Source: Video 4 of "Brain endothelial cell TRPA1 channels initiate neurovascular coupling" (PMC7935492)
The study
The authors ask whether TRPA1 cation channels in the endothelial cells of mouse brain capillaries take part in controlling local blood flow. They use isolated, cannulated and pressurised pieces of brain microvasculature (a parenchymal arteriole with its capillary branches attached), as well as isolated cells and living mice.

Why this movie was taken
It belongs to the calcium imaging of these isolated preparations. The mice (Cdh5-GCaMP8) express the calcium indicator GCaMP8 only in endothelium; brighter means higher intracellular calcium. Here the bath contains the selective TRPA1 antagonist HC-030031 (10 µM). The TRPA1 activator AITC (30 µM) is puffed from a micropipette beside the far ends of the capillaries after 10 s. Single greyscale panel, epifluorescence, 20x objective, recorded at about 23 frames/s. The printed clock runs from 00:00 to 01:00, read as min:s. Scale bar 50 µm. Vessel segments and pipette are not labelled in the frames.

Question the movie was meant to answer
With HC-030031 in the bath, does endothelial calcium change after AITC is applied and, if so, when and where?

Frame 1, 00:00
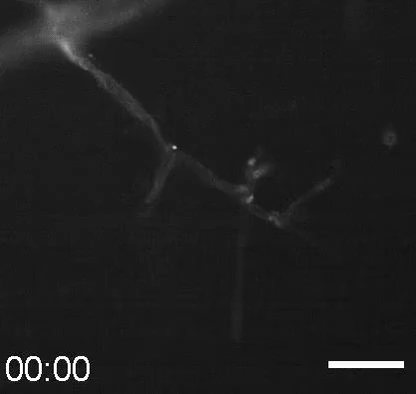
The endothelium of a small piece of mouse brain microvasculature is at rest under TRPA1 blockade, before any AITC has been applied. A wider trunk, probably the parenchymal arteriole or the transitional segment just beyond it, leaves a broad, out-of-focus structure and gives off thin, capillary-like side branches. One endothelial layer lines all these segments. In the brain, capillary endothelial cells can sense local chemical cues and pass signals upstream, cell to cell, to relax arteriolar smooth muscle and bring in more blood.

TRPA1 is a calcium-permeable cation channel that AITC opens by covalently modifying cysteines on its cytosolic side. Channel opening should let calcium into the capillary endothelium, and signalling from there could travel toward the arteriole. HC-030031 should prevent that first step, so a calcium rise now would point to incomplete block or a TRPA1-independent action of AITC or of the puff itself.

GCaMP8 is dim along the trunk and barely above background in the thin branches, consistent with low resting calcium, although thickness and focus also affect brightness. A few bright spots sit at branch points and in a short side cluster. They could be active or damaged cells with high calcium, or compact cell bodies; one frame cannot separate these.

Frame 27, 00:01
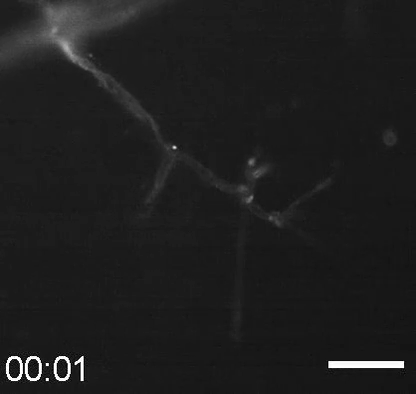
The endothelium stays near its resting calcium level through this first second and a half, still more than eight seconds before AITC. GCaMP8 fluorescence holds steady in the thin capillary branches, and no rise starts at the capillary ends or travels toward the wider vessel.

The exception is where the trunk meets the broad, out-of-focus vessel. A small spot there brightens by about 15%, and the first stretch of trunk beside it gains several percent. Because the vessel does not shift and the branches keep their sharpness, a local calcium rise in one or two endothelial cells is more likely than a focus change, although the thick region makes small movements hard to exclude. Local calcium events in brain capillaries that arise through IP3 receptors are known from other work (PMC10441279). AITC cannot be the cause here.

The bright spots at the branch points keep their intensity, so they are not brief calcium transients on this timescale. Persistently high calcium or compact, indicator-rich cell bodies both remain possible.

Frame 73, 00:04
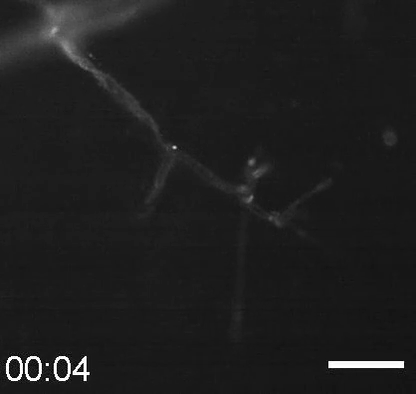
The endothelium is locally active well before AITC, with about five to six seconds still to go. The small spot where the trunk meets the broad vessel keeps brightening, to roughly 50% above its low level, while the adjacent first stretch of trunk dims by nearly a fifth. Neighbouring sites moving in opposite directions, with the vessel itself still, suggest separate cells or cell regions whose calcium rises and is cleared independently.

One capillary also joins in. In the faint twig beyond the last branch point, a small GCaMP8 spot appears from about 00:02 and is more than half as bright again by 00:04. The light summed across the twig rises too, so this is not merely a sharper image of the same signal. It neither reaches the twig's tip nor enters the branch point, so it is probably spontaneous calcium release or entry in one cell.

The branch-point spots are still steady. The baseline under HC-030031 therefore includes spontaneously active sites at both ends of the preparation, and activity at either should not later be counted as an AITC response without further evidence.

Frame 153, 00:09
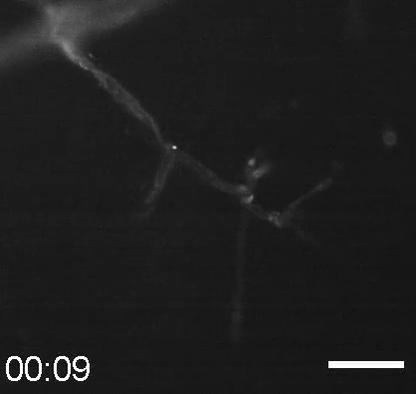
The endothelial site where the trunk meets the broad vessel returns to its low level before AITC is due. Its GCaMP8 signal peaks at about 00:04 to 00:05, weakens through 00:07 and is almost lost by 00:09, so this was a slow transient lasting several seconds. The twig beyond the last branch point follows a similar course: its spot stays bright to 00:06, then loses much of its gain by 00:08.

A new site starts up meanwhile. A short stretch midway along the trunk begins to brighten at about 00:07 and is some 20% above its earlier level by 00:08, while a stretch nearer the trunk's origin fades after a smaller rise. The rest of the trunk and the branch-point spots hold their brightness and position, so a movement of the whole field does not explain this.

Spontaneous calcium events fit best: probably brief store release or calcium entry in single cells, then cleared by pumps. Each stays local. HC-030031 was present throughout, so the endothelium can produce such signals probably without TRPA1. Apart from the twig, the capillary branches are quiet, leaving a usable baseline where AITC will arrive.

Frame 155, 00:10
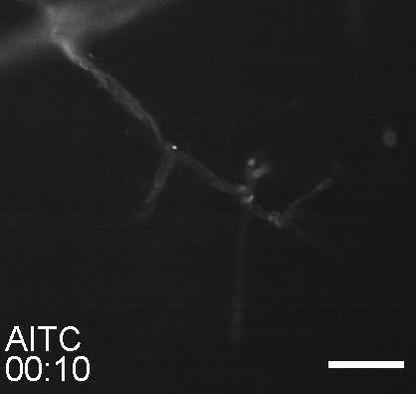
The capillary endothelium is now being exposed to AITC, marked by the label at 00:10, and its calcium has not visibly changed. GCaMP8 brightness in the thin branches matches 00:09, the branch-point spots are steady, and the trunk shows only the weak mid-trunk elevation that began before the label.

This silence does not yet show that HC-030031 works, because the label has only just appeared. AITC must reach the capillary ends, cross the membrane and modify TRPA1's cytosolic cysteines before calcium can rise. That can be fast: in the companion recording of the same preparation without the antagonist, the twig beyond the last branch point and its neighbours reach half their peak within 0.3 to 0.8 seconds of the label. The next second is therefore already a real test.

The branches also keep their position as the label appears, so there is no sign so far that the puff has pushed on them. An immediate calcium rise could have come from such mechanical stimulation of the endothelium, and none is seen.

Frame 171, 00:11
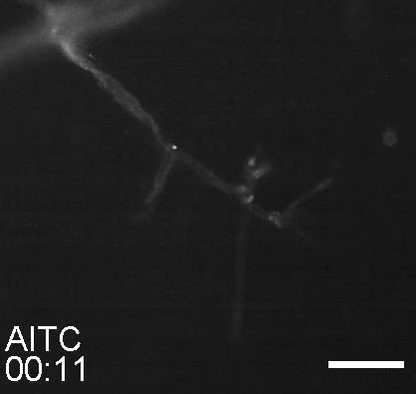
The distal capillary endothelium stays quiet through the first second after AITC, when it should already have responded if TRPA1 could open. GCaMP8 shows no rise in the side cluster, at the last branch point or at the start of the long branch. Without HC-030031, these places in the same preparation brighten about five- to six-fold within this second, so the missing response already points to TRPA1 block, provided AITC reached the vessel equally well.

Single sites higher up do change. The stretch midway along the trunk, already slightly raised before the label, climbs to roughly 60% above its low level, a site nearer the trunk's origin gains about 30%, and the spot where the trunk meets the broad vessel brightens again by about a quarter. They are separated from the capillary ends by silent endothelium, so no conducted wave links them. Spontaneous release or entry is the likelier reading, because two had been active earlier and the third began before AITC. The timing leaves a direct effect of AITC or the puff on the trunk possible.

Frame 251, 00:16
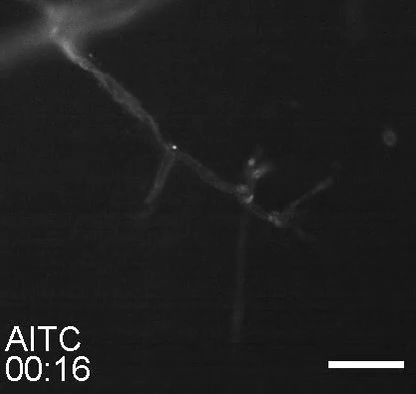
The capillary endothelium shows no AITC wave six seconds after the label appeared, although single sites remain active. GCaMP8 stays at baseline in the side cluster, at the last branch point and in the long branch. The twig beyond the last branch point flashes at about 00:13 to 00:15, gaining some 85% and then fading, much like its spontaneous event before AITC. Its immediate neighbours do not follow, whereas in the unblocked recording the twig leads a wave that crosses the whole network.

Two upstream sites are also bright. The stretch midway along the trunk peaks at about 00:12, some 75% above its low level, and stays raised. The spot where the trunk meets the broad vessel repeats its slow transient, strongest from 00:12 to 00:14. Neither recruits the endothelium beside it.

From about 00:15 the capillary segment between the first two branch points starts to brighten very slightly, without a signal arriving from farther out. Calcium can therefore still rise locally under HC-030031, probably through release or entry that does not need TRPA1, but the synchronized response that AITC should start is missing.

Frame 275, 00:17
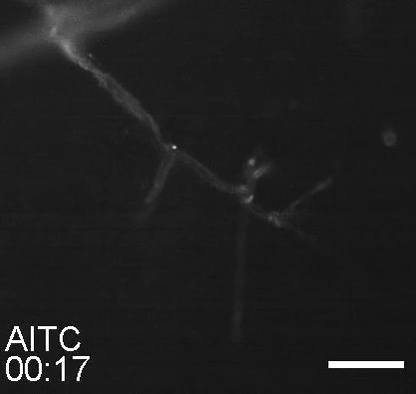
The capillary endothelium still shows no AITC wave between six and nearly eight seconds after the label, but one segment is slowly gaining calcium. The stretch between the first two branch points is now about 15% brighter than at baseline, over a length of roughly 30 micrometres, about that of one endothelial cell. The side cluster and last branch point beyond it stay flat, so nothing has been conducted into it. In the unblocked recording the same segment rose about eight-fold within two seconds, so this is a small and late change. Spontaneous release or weak residual TRPA1 activity could each produce it.

The mid-trunk site is declining but is still well above baseline, the spot where the trunk meets the broad vessel stays moderately bright after its last transient, and the twig's flash has largely faded. These cells are probably clearing calcium at different rates. The lack of a common response fits HC-030031 keeping most TRPA1 channels closed.

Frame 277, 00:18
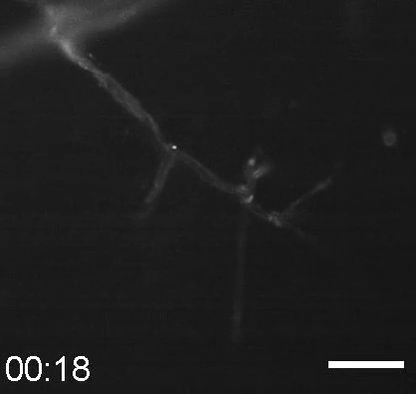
The capillary endothelium shows no sudden change as the AITC label disappears, which probably marks the end of the puff after about eight seconds. GCaMP8 in the side cluster, the last branch point and the thin branches matches 00:17. The segment between the first two branch points keeps its slight elevation and the mid-trunk site its slow decline, and neither jumps at this moment. The branches also hold their position, so the end of ejection did not visibly disturb them.

The end of the puff need not end the stimulus. AITC already in the bath would take time to disperse, and because it binds TRPA1 covalently, modified channels could stay active after the free agonist has gone. Without the antagonist, however, the same network was already lit from the twig to the broad vessel well before this time. The labelled exposure has therefore produced no comparable response, as expected if HC-030031 keeps TRPA1 closed.

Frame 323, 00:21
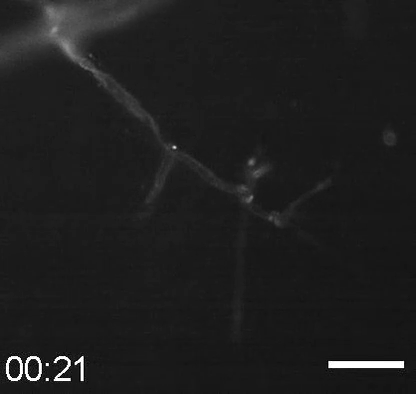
Endothelium just inside the broad vessel produces a large local calcium event. GCaMP8 there begins to brighten soon after 00:18, peaks at about 00:19 some 55% above its low level, and has largely faded by 00:21, while the small junction spot beside it brightens more slowly. A neighbouring cell, or more of the same cell, is probably active.

The capillaries are not entirely silent. The segment between the first two branch points reaches its peak at about 00:20 to 00:21, roughly a third brighter than baseline along about 30 micrometres. It fades toward both branch points, and the far end of the trunk stays flat between it and the broad vessel, so nothing shows one event driving the other. Late onset, small size and confinement to about one cell length make spontaneous calcium release likely, though weak residual TRPA1 activity in this one cell cannot be excluded.

A site near the trunk's origin also starts to brighten just before 00:21. With no movement of the vessel and a gain in summed light, focus does not readily explain these events.

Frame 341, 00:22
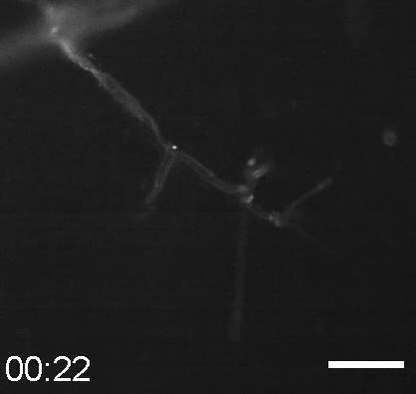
A site near the trunk's origin is now the most active endothelium, twelve seconds after AITC began. Its GCaMP8 signal rises by some 65% within about a second, peaks just before 00:22 and is already turning down. The small junction spot is still distinct, while the larger patch inside the broad vessel has almost returned to its low level. Neighbouring sites thus switch on and off separately, probably because separate cells, or parts of one cell, release and clear calcium independently.

In the capillaries, the segment between the first two branch points has passed its peak and begins to fade. The side cluster, last branch point and long branch remain flat, so covalently modified TRPA1 channels, if there are any, are not producing a delayed response where AITC acted strongly without the blocker. That is what HC-030031 should do, although poorer AITC delivery in this trial would look the same.

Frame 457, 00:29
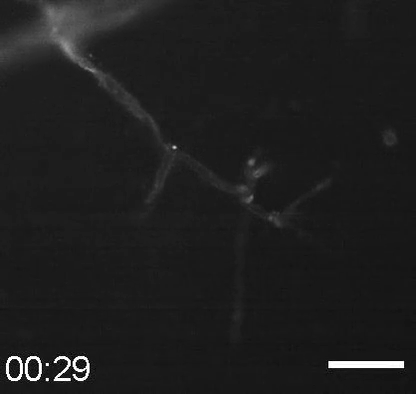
Endothelium along the trunk and broad vessel keeps producing local calcium events nineteen seconds after AITC began, while the capillaries return to rest. The larger patch inside the broad vessel clearly brightens again from just before 00:23, peaks at about 00:24 some 40% above its low level, and decays over the next five seconds. The small junction spot peaks again near 00:25 and weakens by 00:29. The site near the trunk's origin fades, flickers at about 00:27, and starts another sharp rise at 00:29. The mid-trunk site has drifted back almost to baseline.

These sites differ in timing and duration, as expected if each cell runs its own cycle of calcium release and clearance. Because the spot was active before AITC, such activity probably does not need TRPA1.

In the segment between the first two branch points, the small rise has gone by about 00:28. The side cluster and branch points never brightened, so a slow network-wide TRPA1 response is now unlikely, as expected under HC-030031.

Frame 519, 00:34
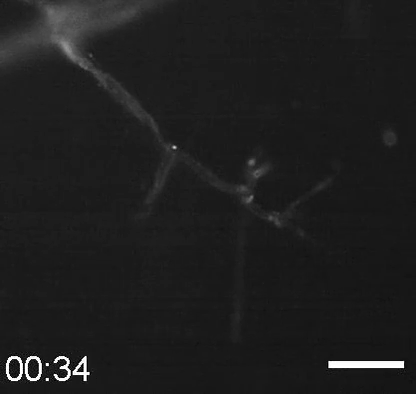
Single endothelial cells remain active 24 seconds after AITC began, but there is still no network response. The site near the trunk's origin completes its sharp transient at 00:30, shows a smaller one at 00:32 and is quiet by 00:34. The patch inside the broad vessel makes a weak, brief rise at 00:31, and the junction spot settles to its lowest level so far.

At the other end of the network, the twig beyond the last branch point lights up again from about 00:32 and is nearly twice its resting GCaMP8 level by 00:33 to 00:34. The detached round body changes its focus appearance meanwhile, but the light summed across the twig also rises, so calcium is the better explanation. The same spot was active before AITC, and the branch point next to it stays flat, so this is probably another spontaneous event in one cell.

A twig that lights without starting a wave fits a capillary network in which HC-030031 keeps most TRPA1 channels closed.

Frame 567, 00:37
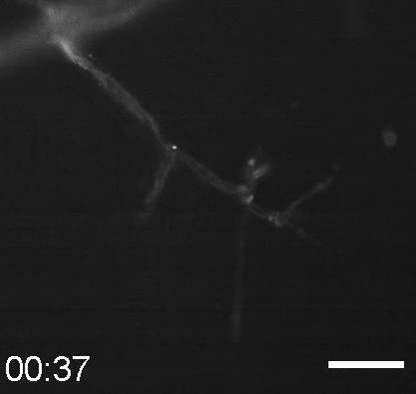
The capillary endothelium shows no spreading response 27 seconds after AITC began. The twig beyond the last branch point loses about half of its latest GCaMP8 gain by 00:37 but stays above its resting level, so calcium in that cell is probably being cleared slowly. Its tip flickers faintly, while the last branch point, the side cluster and the segment between the first two branch points stay flat.

At the other end, the first stretch of trunk next to the broad vessel begins to brighten gradually and is more than 10% up by 00:36, just as the small junction spot beside it lies at its lowest level. A slow rise in one cell and rest in its neighbour again suggest separate control of calcium.

TRPA1 channels modified covalently by AITC should not have recovered quickly. The lasting silence of most capillaries therefore fits HC-030031 keeping them from conducting, though poorer delivery in this trial is still possible.

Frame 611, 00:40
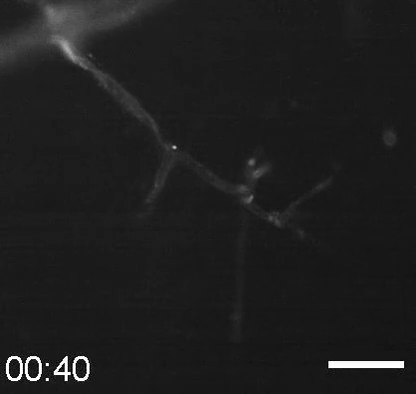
One capillary cell shows its strongest calcium event so far, just under 30 seconds after AITC began, but the network as a whole stays at rest. In the twig beyond the last branch point, the GCaMP8 spot brightens again from about 00:38 and is more than twice its resting level by the end of this interval. A focus change alone is unlikely, because the light summed across the twig increases and the same spot has flashed repeatedly since before AITC. Spontaneous release or entry in one cell is the simplest reading; weak residual TRPA1 activity could add to it. The branch point next to it does not follow.

The first stretch of trunk also keeps brightening, to about a quarter above its low level, and the patch inside the broad vessel rises again more weakly from 00:38. The endothelium between the twig and these sites shows no signal, so nothing is seen to be conducted, as expected if HC-030031 keeps TRPA1 closed.

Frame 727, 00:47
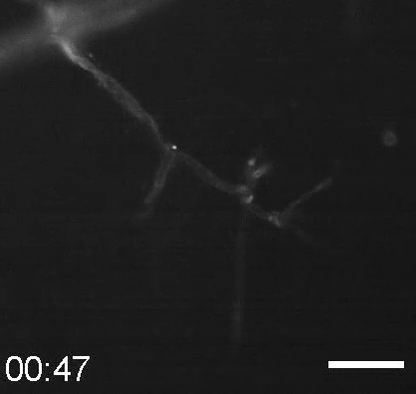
The calcium rise in the twig beyond the last branch point lasts several seconds. Its GCaMP8 spot drops from its peak by 00:41, stays about 60% above rest through 00:42, and fades to near its resting level by about 00:45, without the branch point brightening. Slow clearance in one cell explains this well. Channels held open by covalently bound AITC would more likely give a lasting rise, so residual TRPA1 activity looks less likely than a spontaneous event.

The most prominent activity is at the start of the trunk. The first stretch beside the broad vessel reaches its peak at about 00:42, some 30% above its low level after a slow climb, then falls most of the way back by 00:47. The patch inside the broad vessel peaks weakly at the same time. The junction spot makes a small rise only afterwards, near 00:45, when the site just down the trunk also flickers.

The other capillaries stay at resting calcium 37 seconds after AITC began, with no signal entering the trunk from them, as expected from TRPA1 block by HC-030031.

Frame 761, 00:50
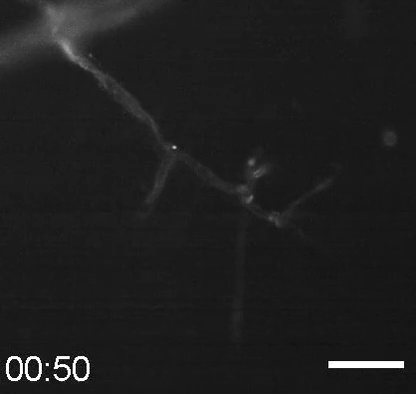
The capillary endothelium is at resting calcium nearly 40 seconds after AITC began, in one of its quietest intervals. No GCaMP8 rise starts at the branch ends or moves up the trunk between 00:47 and 00:50. The twig beyond the last branch point is close to its resting level, so the cell there has cleared its last calcium event and is probably between spontaneous episodes.

Where the trunk meets the broad vessel, activity is low but not absent. The first stretch of trunk and the junction spot stay only about 10% above their lowest levels, and the patch inside the broad vessel continues to decline. The bright spots at the branch points dim very gradually, together and without transients, which fits slow bleaching of GCaMP8 better than a change in calcium. The silence still agrees with HC-030031 keeping TRPA1 closed.

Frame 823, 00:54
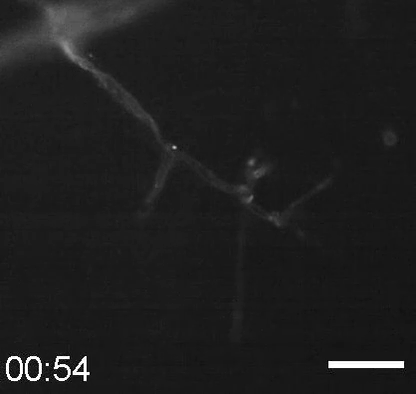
The twig beyond the last branch point becomes active once more, 43 to 44 seconds after AITC began. Its GCaMP8 spot brightens from about 00:53 and is some 50% above its resting level by 00:54. The long thin branch looks fainter and the detached round body more ring-like at this time, so focus may contribute. But at the twig's strongest event, near 00:40, the body looked filled rather than ring-like, so focus does not account for both. Repeated spontaneous release or entry in one cell is the simpler common explanation, with the same place active since before AITC.

The far part of the trunk, above the first branch point, also brightens by about 15% from 00:52. Neither signal spreads: the endothelium between the twig and the trunk stays flat. Where the trunk meets the broad vessel, the junction spot makes only a slight rise near 00:51 before fading. The absence of any network response still fits HC-030031 keeping TRPA1 closed.

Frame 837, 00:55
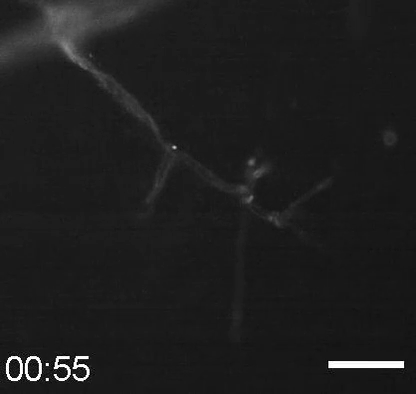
The calcium rise in the twig beyond the last branch point starts to fade within this second, about 44 to 45 seconds after AITC began. Its GCaMP8 spot softens again without the branch point brightening, so the event stays in what is probably one cell and is being cleared there. A small focus change may alter how sharp the twig looks, since the long thin branch appears slightly fuller.

The far part of the trunk keeps its slight elevation, and the start of the trunk, next to the broad vessel, dims to about its lowest level. None of these changes travels from one site to another. The other capillaries remain at resting calcium, which still agrees with HC-030031 keeping TRPA1 closed.

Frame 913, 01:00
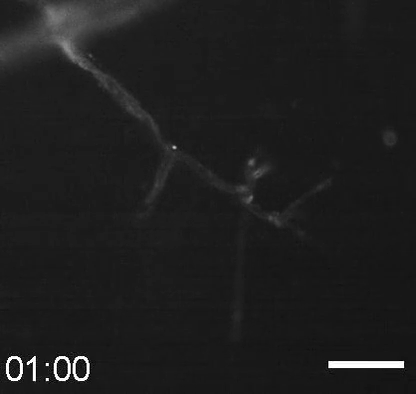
The capillary network ends the recording without an AITC wave, 50 seconds after the label appeared, while scattered cells stay active. The twig beyond the last branch point brightens again, peaking at about 00:57 nearly twofold above rest, and remains raised. A new site midway along the trunk turns on at about 00:56 and holds some 25% above its low level. The patch inside the broad vessel begins another rise at about 00:58. Between these sites the endothelium is flat, so each is probably a separate spontaneous event.

Across the movie, local calcium activity recurs at the trunk's origin, along the trunk and in the twig. It began before AITC, so it is probably largely independent of TRPA1. The side cluster and last branch point, which respond strongly to AITC without the antagonist in the same preparation, never brighten here. That contrast is what HC-030031 should produce by keeping TRPA1 closed, unless AITC was delivered less well or the channels had been desensitized by an earlier exposure.

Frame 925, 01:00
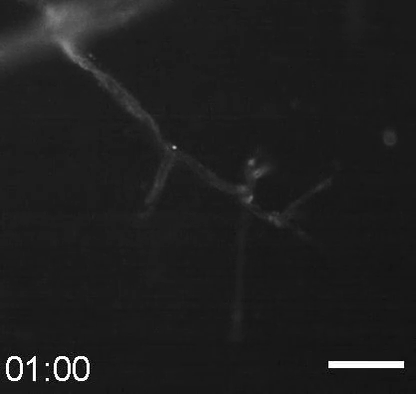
The endothelium does not produce a new capillary event in this last half second or so of the recording. GCaMP8 is steady in most capillary branches and at the fixed bright spots. The twig beyond the last branch point and the active site midway along the trunk remain moderately raised. The patch just inside the broad vessel is still climbing, to nearly 20% above its low level, so the recording stops during another local event there.

The movie therefore ends without a spreading capillary response about 50 seconds after AITC began, either at the branch ends or as a signal conducted toward the broad vessel. This is what HC-030031 should produce if it keeps TRPA1 from letting calcium in, though so short an interval adds little to that case.

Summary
One endothelial layer lines the arteriole and its capillary branches. AITC should open TRPA1 by modifying its cysteines, letting calcium into capillary endothelium. A slow calcium signal, sustained by ATP release through pannexin-1 and by P2X receptors, can then travel toward the arteriole (PMC8151290). HC-030031 should block the first step.

GCaMP8 shows no such wave here, but the endothelium is not silent. Before AITC, the junction of trunk and broad vessel (probably the arteriole) brightens and fades between 00:01 and 00:09, a distal twig lights at 00:03 to 00:06, and a mid-trunk site starts rising at about 00:07. That site peaks at 00:12 (about +75%), and the junction again at 00:12 to 00:14. The capillary segment between the first two branch points rises slowly from 00:15 to 00:20 (about +34%) and recovers by 00:28. A patch inside the broad vessel peaks at 00:19 and 00:24, a site near the trunk's origin at 00:22 and 00:30, and the first stretch of trunk at 00:42. The twig repeats at 00:14, 00:34, 00:40, 00:54 and 00:57. Each event stays local.

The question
No wave follows AITC. For 50 seconds after 00:10, the side cluster and last branch point stay at baseline apart from a slow, bleaching-like dimming. A companion recording of the same preparation without HC-030031 shows what is missing: the twig brightens within 0.3 seconds, the last branch point and cluster reach about six-fold within a second, and the signal reaches the broad vessel by about two seconds. This makes an unresponsive preparation unlikely and supports TRPA1 block. Local changes do occur after AITC, but most are at places already active before it. The slow capillary-segment rise (eight-fold and faster without the blocker) and the mid-trunk jump at 00:10 could include weak or direct effects of AITC or the puff. The order of the two trials is not shown, so desensitization by an earlier exposure, or poorer delivery in this trial, is not excluded. The long-branch and distal-branch tips do not brighten even without the blocker, so their silence says little.

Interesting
First, spontaneous local calcium events continue under TRPA1 block at six or more sites. They are probably store release or entry through other channels; IP3 receptor events lasting up to about a minute are known in brain capillaries (PMC10441279). I am fairly confident they are calcium, because the vessel does not move and summed light rises locally, but focus could contribute in the thick junction. Store depletion or IP3 receptor block, with a calcium-insensitive label, would test this.

Second, the events do not spread, whereas the AITC signal without blocker crosses the network. Perhaps one cell's event releases too little ATP to recruit its neighbours. Confidence is low. Graded AITC, with and without P2X block, would help.

Third, bright spots at branch points only dim by about 10% in a minute. The side cluster's strong response without the antagonist argues against its cells being dead or lastingly high in calcium; the spot at the first branch point shows no clear response and remains unexplained. Nuclear and viability dyes could settle this.

